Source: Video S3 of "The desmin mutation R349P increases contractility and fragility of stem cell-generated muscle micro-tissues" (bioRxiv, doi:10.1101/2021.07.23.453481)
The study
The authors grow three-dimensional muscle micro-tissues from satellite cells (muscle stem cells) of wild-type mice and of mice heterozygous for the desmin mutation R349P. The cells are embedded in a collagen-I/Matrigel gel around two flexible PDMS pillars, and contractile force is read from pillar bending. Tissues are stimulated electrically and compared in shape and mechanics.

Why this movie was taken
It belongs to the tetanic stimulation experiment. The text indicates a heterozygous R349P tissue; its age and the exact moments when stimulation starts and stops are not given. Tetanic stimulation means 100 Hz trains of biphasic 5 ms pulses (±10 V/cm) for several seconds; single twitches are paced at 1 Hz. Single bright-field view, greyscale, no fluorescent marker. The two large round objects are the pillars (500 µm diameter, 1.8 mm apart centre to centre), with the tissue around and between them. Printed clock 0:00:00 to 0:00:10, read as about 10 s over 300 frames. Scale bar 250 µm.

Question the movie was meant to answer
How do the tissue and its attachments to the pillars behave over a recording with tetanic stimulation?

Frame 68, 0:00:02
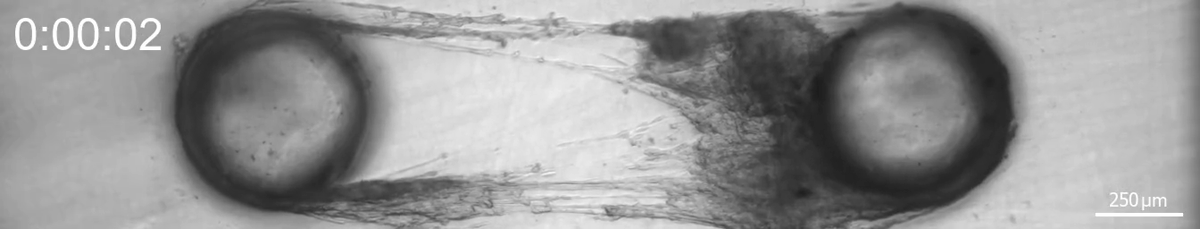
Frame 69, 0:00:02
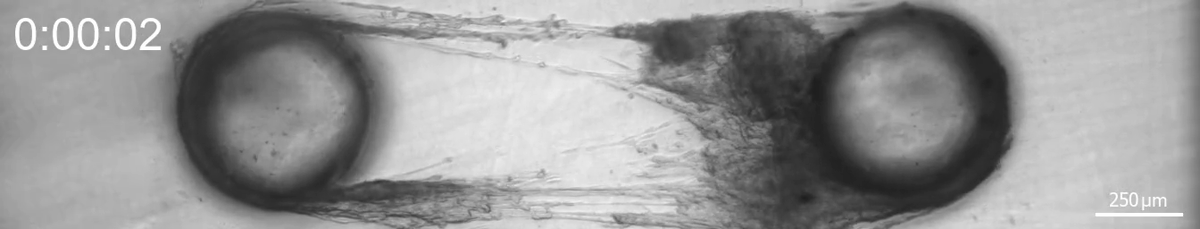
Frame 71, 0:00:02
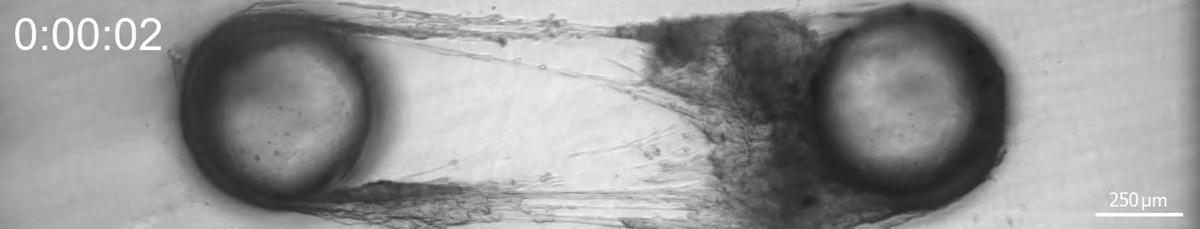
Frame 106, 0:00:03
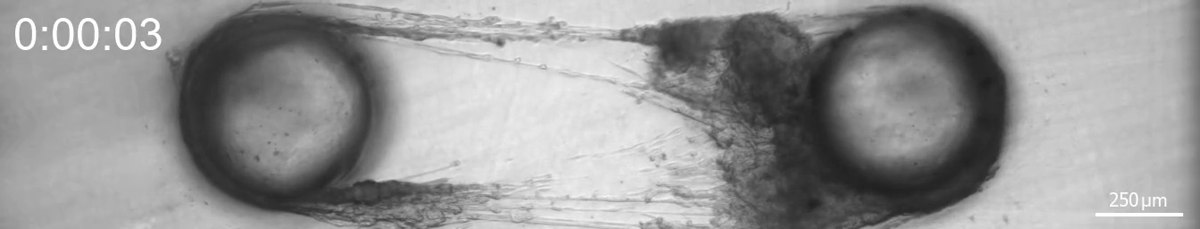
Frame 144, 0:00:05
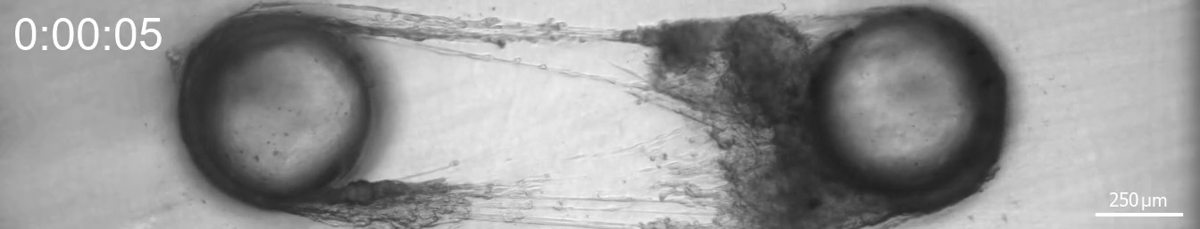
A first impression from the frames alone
Individual strands of one bundle rupture under the tissue's own tetanic force, and the bend falls with them. Seen: the bundle is continuous through two twitches. In the early tetanus, free ends then appear and recoil in opposite directions: one runs more than 200 µm toward the dense mass and curls, while crinkled tissue withdraws toward the thinly attached pillar as a stump. The pillars begin to straighten at about the same time. Known: desmin links Z-discs to each other and to costameres, and R349P fibre bundles were reported to rupture more readily on stretch. Inference: this is self-inflicted mechanical failure inside the tissue rather than loss of a pillar attachment. The frames do not show whether myotube, cell-matrix junction or gel fails first, nor whether the mutation is the cause.

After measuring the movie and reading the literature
Mutant muscle strip tears under its own pull
In one muscle strip grown from desmin-mutant cells, two strands snap within a second of the start of a sustained, electrically driven contraction, as the authors report; the second snap coincides with a sudden small loss of force, while the first does not.

Not testable here: whether the mutation is responsible, what parts first, and whether the ends recover. There is one tissue with a tearing bundle, one wild-type movie that is not matched for thickness, no dye, and no footage after stimulation.

Muscle must carry the force it makes, and in this desmin-mutant micro-tissue a thin bundle beside the left pillar does not. It is continuous through two twitches. Tetanus starts at frame 69 and raises the summed pillar bend to 42 µm, about 1.6 times the twitch. One strand shows a free end at frames 77-79. A second lets go by frame 88, and its end travels about 280 µm towards the dense mass and curls. Crinkled tissue withdraws 109 µm the other way while background moves at most 0.3 µm. The observation is real. The rupture is partial: threads still cross at the end, bend remains at 63% of peak, and the bundle was frayed from frame 1.

Tissue beside the pillar moves towards it and the free ends arise mid-span, so this is failure inside the tissue and not loss of an attachment. The claim that the bend falls with the strands holds for one of two breaks. Around the second, frames 85-89 lose 5.9% of peak, against largest falls of 1.9% in mutant Video S2 and 0.8% in wild-type Video S1. The first break costs nothing measurable. The rest is a smooth decay; Video S2 loses 23% without a snap that I could see, so ordinary fade may explain much of the 37%. The onset cannot be fixed to a frame.

One detail goes beyond the authors' account. Each twitch stretches the thin middle segment by about 30 µm and it returns to within about 3 µm. In tetanus it keeps lengthening, by another 25 µm from frame 72 to 80 and 33 µm by frame 84, with the bend steady. None of six spans in Videos S1 and S2 does this. The muscle-rich ends thus seem to pull out a weak segment in series before the pillars register it. Creep without damage would look the same.

The paper reports the finding: rupture of individual fibres in Videos 2-3, rupture in tetanus in Video 3, attributed to cell-generated stress. All five figures were viewed; none plots Video S3's time course. The nearest other paper opened, PMC5431221, shows R349P bundles rupturing sooner under imposed stretch. What is left as new is timing in one tissue; the result is sound but already in print.

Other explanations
1. Pillar slip or attachment loss (about 3%). For: tissue beside the left pillar slides about 40 µm. Against: it slides towards the pillar, free ends arise mid-span, bend remains.
2. Ordinary tetanic fade as the main cause of the total bend fall (about 55%; it does not explain the breaks). For: S2 falls to 77% and S1 to 93% of peak without a snap. Against as sole cause: S3 falls to 63%, and its 5.9% step is three times the largest in S2.
3. Reversible series-elastic stretch as the whole of the gap widening (about 10%). For: twitch stretch recovers. Against: widening continues at steady bend. Viscoelastic creep without damage stays possible.
4. Stimulation ends inside the movie (about 5%). Against: S1 and S2 show an abrupt fall when it ends; S3 shows none to frame 300.
5. Focus, drift or codec artefact (<2%). Twitch blur and codec steps exist; background moves at most 0.3 µm against about 280 µm of recoil.
6. Thin, frayed geometry rather than the mutation (cannot tell): the single wild-type tissue shown is much thicker.

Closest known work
Source preprint 10.1101/2021.07.23.453481 (opened): same movie, same conclusion. Left as new: only the timing of two breaks against bend and the widening at steady bend, in one tissue.
PMC5431221 (opened): R349P soleus bundles, heterozygous and homozygous, rupture more on stretch; same fragility, but imposed stretch of adult muscle.
PMC7432536 (opened): mutant single fibres break at lower strain; imposed stretch.
PMC6656739 (opened): ageing R349P bundles, stretch-induced rupture; imposed stretch.
PMC12433831 (not opened, search abstract only): exercise-induced sarcomere lesions in R349P mice; in vivo, sarcomere scale.

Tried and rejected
First pillar tracker diverged through a sign error; discarded, replaced and tested in a check. Template tracking of patches stalled after frame 144; replaced by sub-pixel tracking with a background control. Dating bend onset to one frame failed. My earlier wording that the loss at strand 2 was about 2 µm and otherwise like S2 was tested with a sliding window: the step is 5.9% of peak and exceptional. Simple elastic stretch as the whole of the gap widening was tested on twitches and did not suffice. Rejoining after stimulation: not testable, the movie ends first. Searches for other engineered muscle tearing in its own tetanus gave nothing closer.

